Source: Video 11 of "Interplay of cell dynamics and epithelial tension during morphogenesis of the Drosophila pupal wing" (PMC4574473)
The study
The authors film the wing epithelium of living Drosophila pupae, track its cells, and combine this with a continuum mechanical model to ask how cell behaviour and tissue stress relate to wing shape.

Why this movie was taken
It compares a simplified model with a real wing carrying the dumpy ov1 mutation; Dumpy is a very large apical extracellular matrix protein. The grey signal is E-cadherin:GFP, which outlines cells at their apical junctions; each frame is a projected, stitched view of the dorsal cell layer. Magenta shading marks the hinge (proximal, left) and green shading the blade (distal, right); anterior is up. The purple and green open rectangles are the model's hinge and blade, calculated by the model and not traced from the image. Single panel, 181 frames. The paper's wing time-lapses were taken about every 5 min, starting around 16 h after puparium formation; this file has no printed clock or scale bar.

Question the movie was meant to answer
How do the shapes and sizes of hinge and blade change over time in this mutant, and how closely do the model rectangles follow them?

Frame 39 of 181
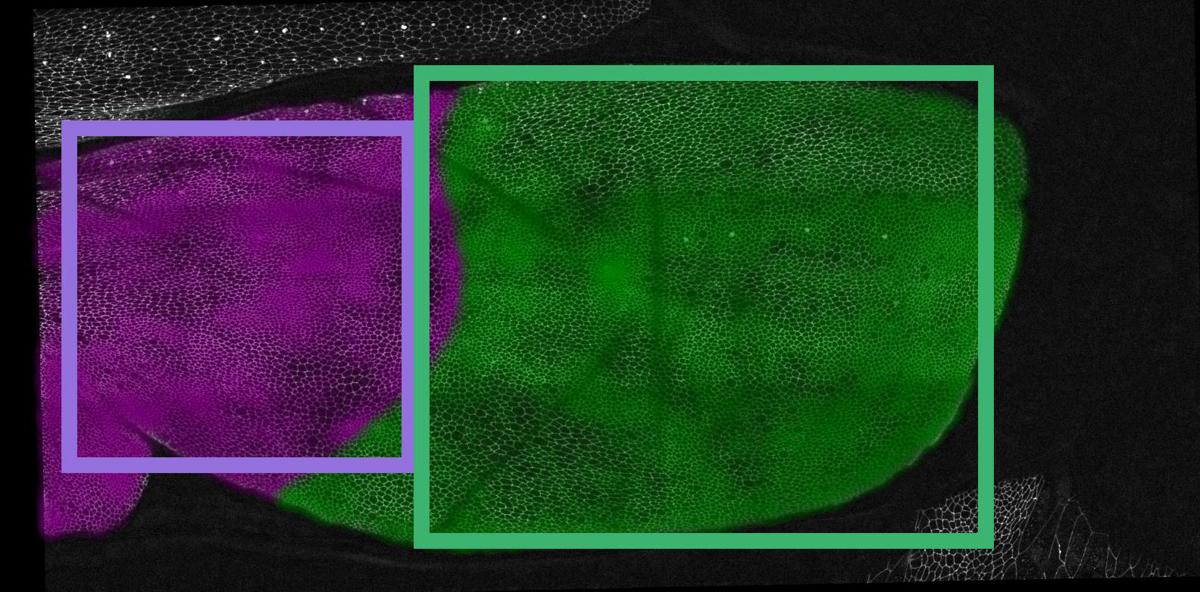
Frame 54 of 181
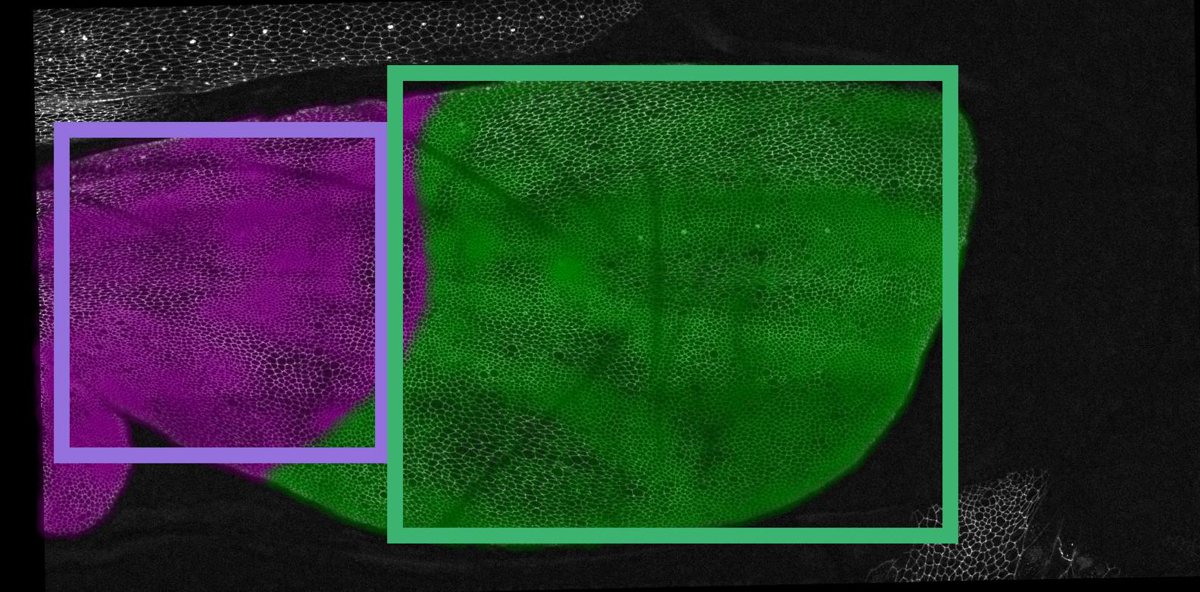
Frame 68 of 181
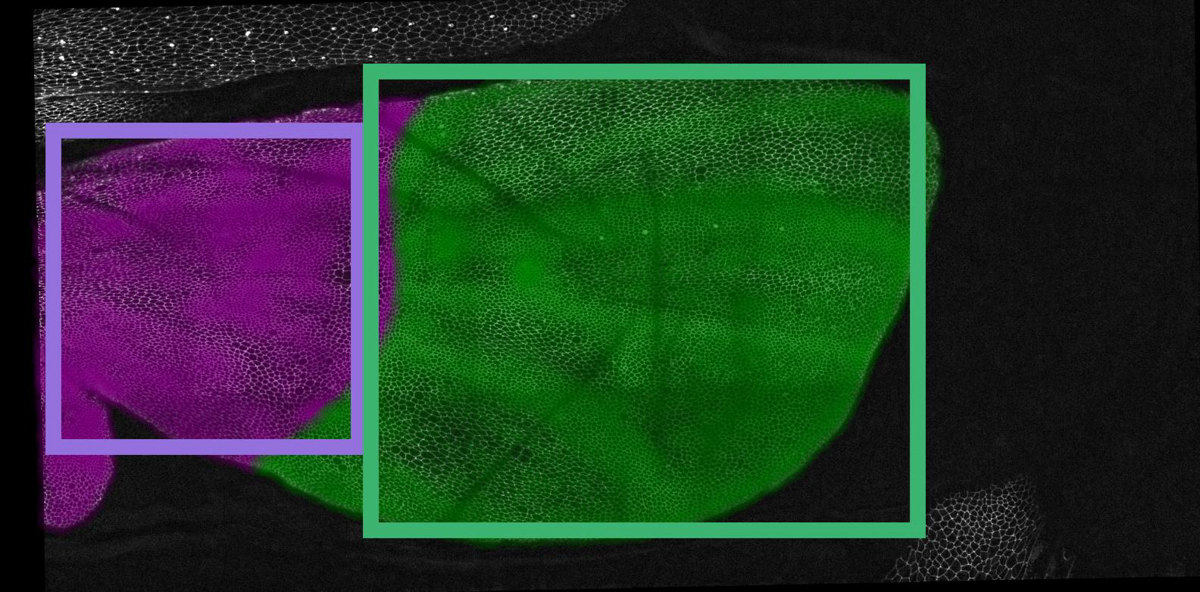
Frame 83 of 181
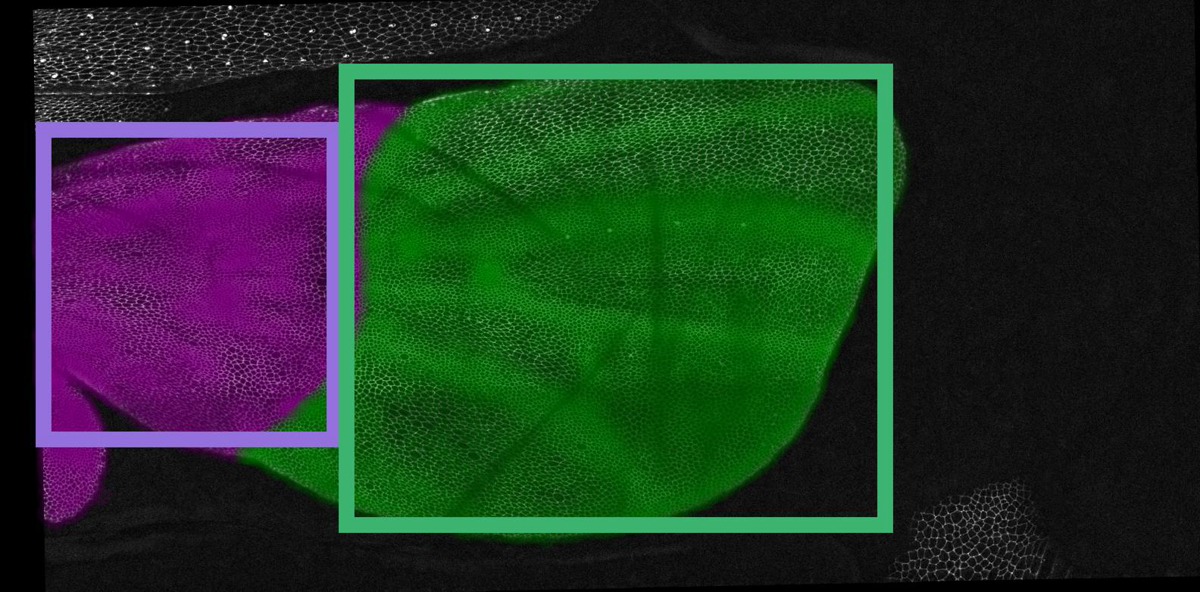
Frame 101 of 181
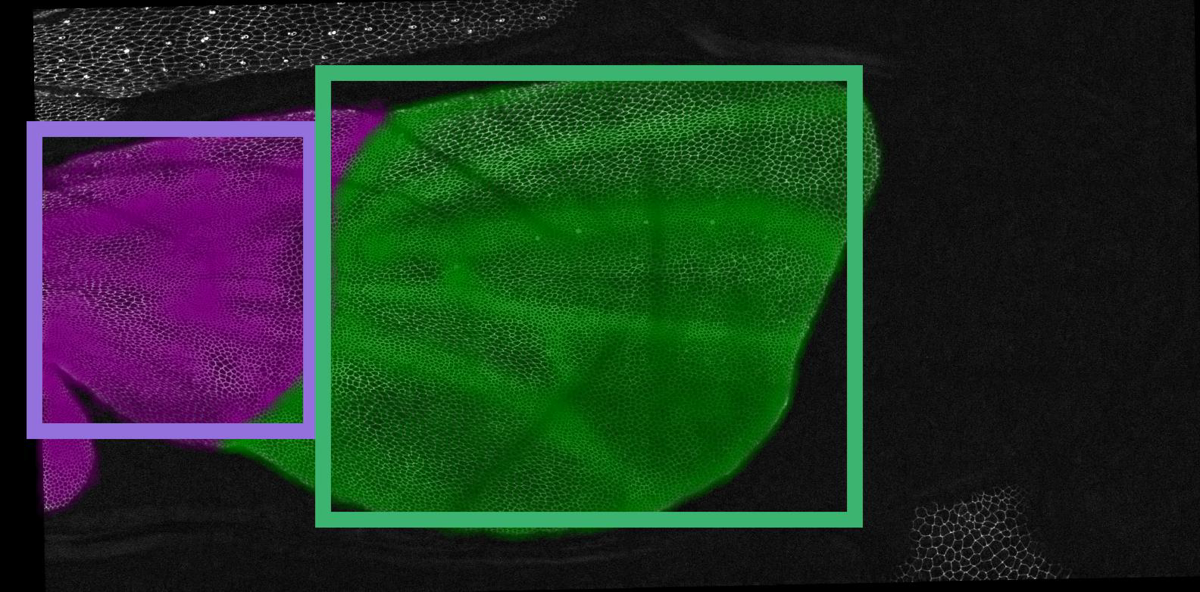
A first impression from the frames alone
Cells of the lagging lobe shrink, then enlarge apically while the blade as a whole loses area. Seen: in the close-ups, cells near the anterior tip form a fine mesh around frames 37-42. The same lobe has clearly coarser polygons by about frames 83-119. The notes describe a mesh becoming finer and stop there, so this reversal is not explained. Known: intervein cells can expand apically after divisions end, and stretched epithelium also enlarges its cells. Inference: either a normal post-mitotic intervein programme is running, or residual anchorage at the tip puts this lobe under tension. The second option would make cell area a local readout of where the margin is still held. The crop is fixed, but the tip-adjacent tissue can be followed through it.

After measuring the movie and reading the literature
A small wild-type-like cell-area rebound in dumpy wings
In the one dumpy mutant wing filmed, cells near the anterior tip shrink, widen again by roughly a tenth and then shrink further, and the one normal wing measured shows a similar small rebound in the same place, so the rebound alone does not show that this lobe is being held back.

Two tests that would settle this could not be run: division counts from individually tracked lobe cells, and tension measured in the lobe. The cause of the rebound is therefore untested; what follows concerns its presence.

The pupal wing blade divides early, so its cells first become much smaller. The first reader saw the anterior tip of a dumpy wing become coarse again while the blade shrank, and asked whether this was a normal programme or tension at a still-attached tip.

I followed patches of tissue by optical flow and segmented their cells. Sensory organs carried back 118 frames landed within about 5 px of their real positions. In the distal half of the lobe, mean apical area fell from 66 px2 at frame 1 to 31 at frame 49, rose to 35 by frame 85, and fell to 26 by frame 181. Three of three lobe patches rise (12%, 9%, 28%; z=3.2, 1.9, 3.8), the last on few cells. A stricter segmentation gives about 6%, and a spectral check did not confirm it. So the reversal is probably real but small, brief and later than stated: at frame 37 cells were as large as at the later peak. The blade lost area meanwhile.

In the one wild-type wing measured, three of three patches in the same region also rise (8%, 13%, 20%; z=1.8, 2.9, 3.7) and then decline. Cells there are also larger than those posterior to L3. Neither a coarser mesh nor a rebound of this size is therefore special to the lagging lobe. In one distally cut wing the region rises 19-27%, which speaks against distal anchorage as a requirement, though this may be recovery from the cut.

Other measurements cut the other way. In the one anteriorly cut wing, distal L2-L3 shrinks from about 33-37 to 19 px2 without a comparable rebound. Wild-type distal L3-L4 rises only 4% (z=1.5), and the dumpy one rises or falls depending on the setting. So I cannot say that all intervein cells do this, or that it is independent of mechanics.

The source paper plots a dip near 22 h and slight recovery by 28 h as a blade mean in three wild-type wings; its dumpy mean is almost flat, from a region that omits the lobe. I did not open Figures 2, 8, 9, 10 or the dumpy shear supplement.

I conclude that this is most likely a regional instance of a known time course. More anterior-cut wings of known age would test the remaining mechanical lead.

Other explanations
1. Residual distal-tip anchorage stretches the lobe and makes cell area a readout of attachment (about 10%). Decisive test, junction ablation in the lobe over time, cannot be run on this file. Against: main-lobe rises (+12%, +9%) are no larger than in the attached WT wing (+8%, +13%); the distally cut wing still shows a rise (+25%, +19%). For: the dumpy tip patch rises more than the WT tip patch (+28% vs +20%), though on 20-49 cells; and Video 12's rise may be recovery from the cut, which weakens it as a refutation. Lobe versus distal L3-L4 in the same wing is inconclusive: the latter rises 18% under one setting and falls under the other.

2. Anterior-margin attachment or antero-posterior tension is needed for the rebound (about 17%). For: comparable rise in WT, dumpy and distal-cut wings, none in the anterior-cut wing (distal L2-L3 33-37 to about 19 px2). Against: one wing per condition, thin patches, unmatched start stages; proximal L2-L3 in that wing does rise late (21.9 at f111 to 24.2 at f141).

3. Display or segmentation artefact (about 8%). The size depends on the setting (6-12%) and the spectral check failed to confirm it; but both settings agree on sign in the whole lobe.

Remaining about 5%: something else.

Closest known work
Nearest, opened: PMC4574473 (source; passages and three figures). Same: a dip and slight recovery of mean WT cell area in three wings. Left as new: a regional measurement in the dumpy lobe, which lies outside the paper's tracked dumpy region, in one wing.
PMC10843330 (opened, keyword passages): WT and core PCP mutant pupal wings, area change split into cell area, division and extrusion; not dumpy.
PMC10897427 (opened; keyword search for apical area terms gave no match): used for nothing.
PMC11058509 (abstract only): apical relaxation of wing epithelium during protrusion disassembly; no dumpy lobe.
PMC8520396 (abstract only): dumpy oblique wings shortened through altered tension; no cell-area time course in the abstract.

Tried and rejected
Fixed crops (tissue moves through them), replaced by flow-tracked patches. Stricter segmentation merged small dim cells; kept only as a sign check. Power-spectrum cell scale: too noisy for a rise of this size, and it did not confirm it. Narrow distal L3-L4 tip patch in the main movie: hidden by the rectangle near f37. Proximal L2-L3 and marginal patches: folds and dim signal make the two settings disagree. A check timed out before measuring; a check was empty. Not run: individual cell tracking, division counts, Video 2 and Video 5 measurement.

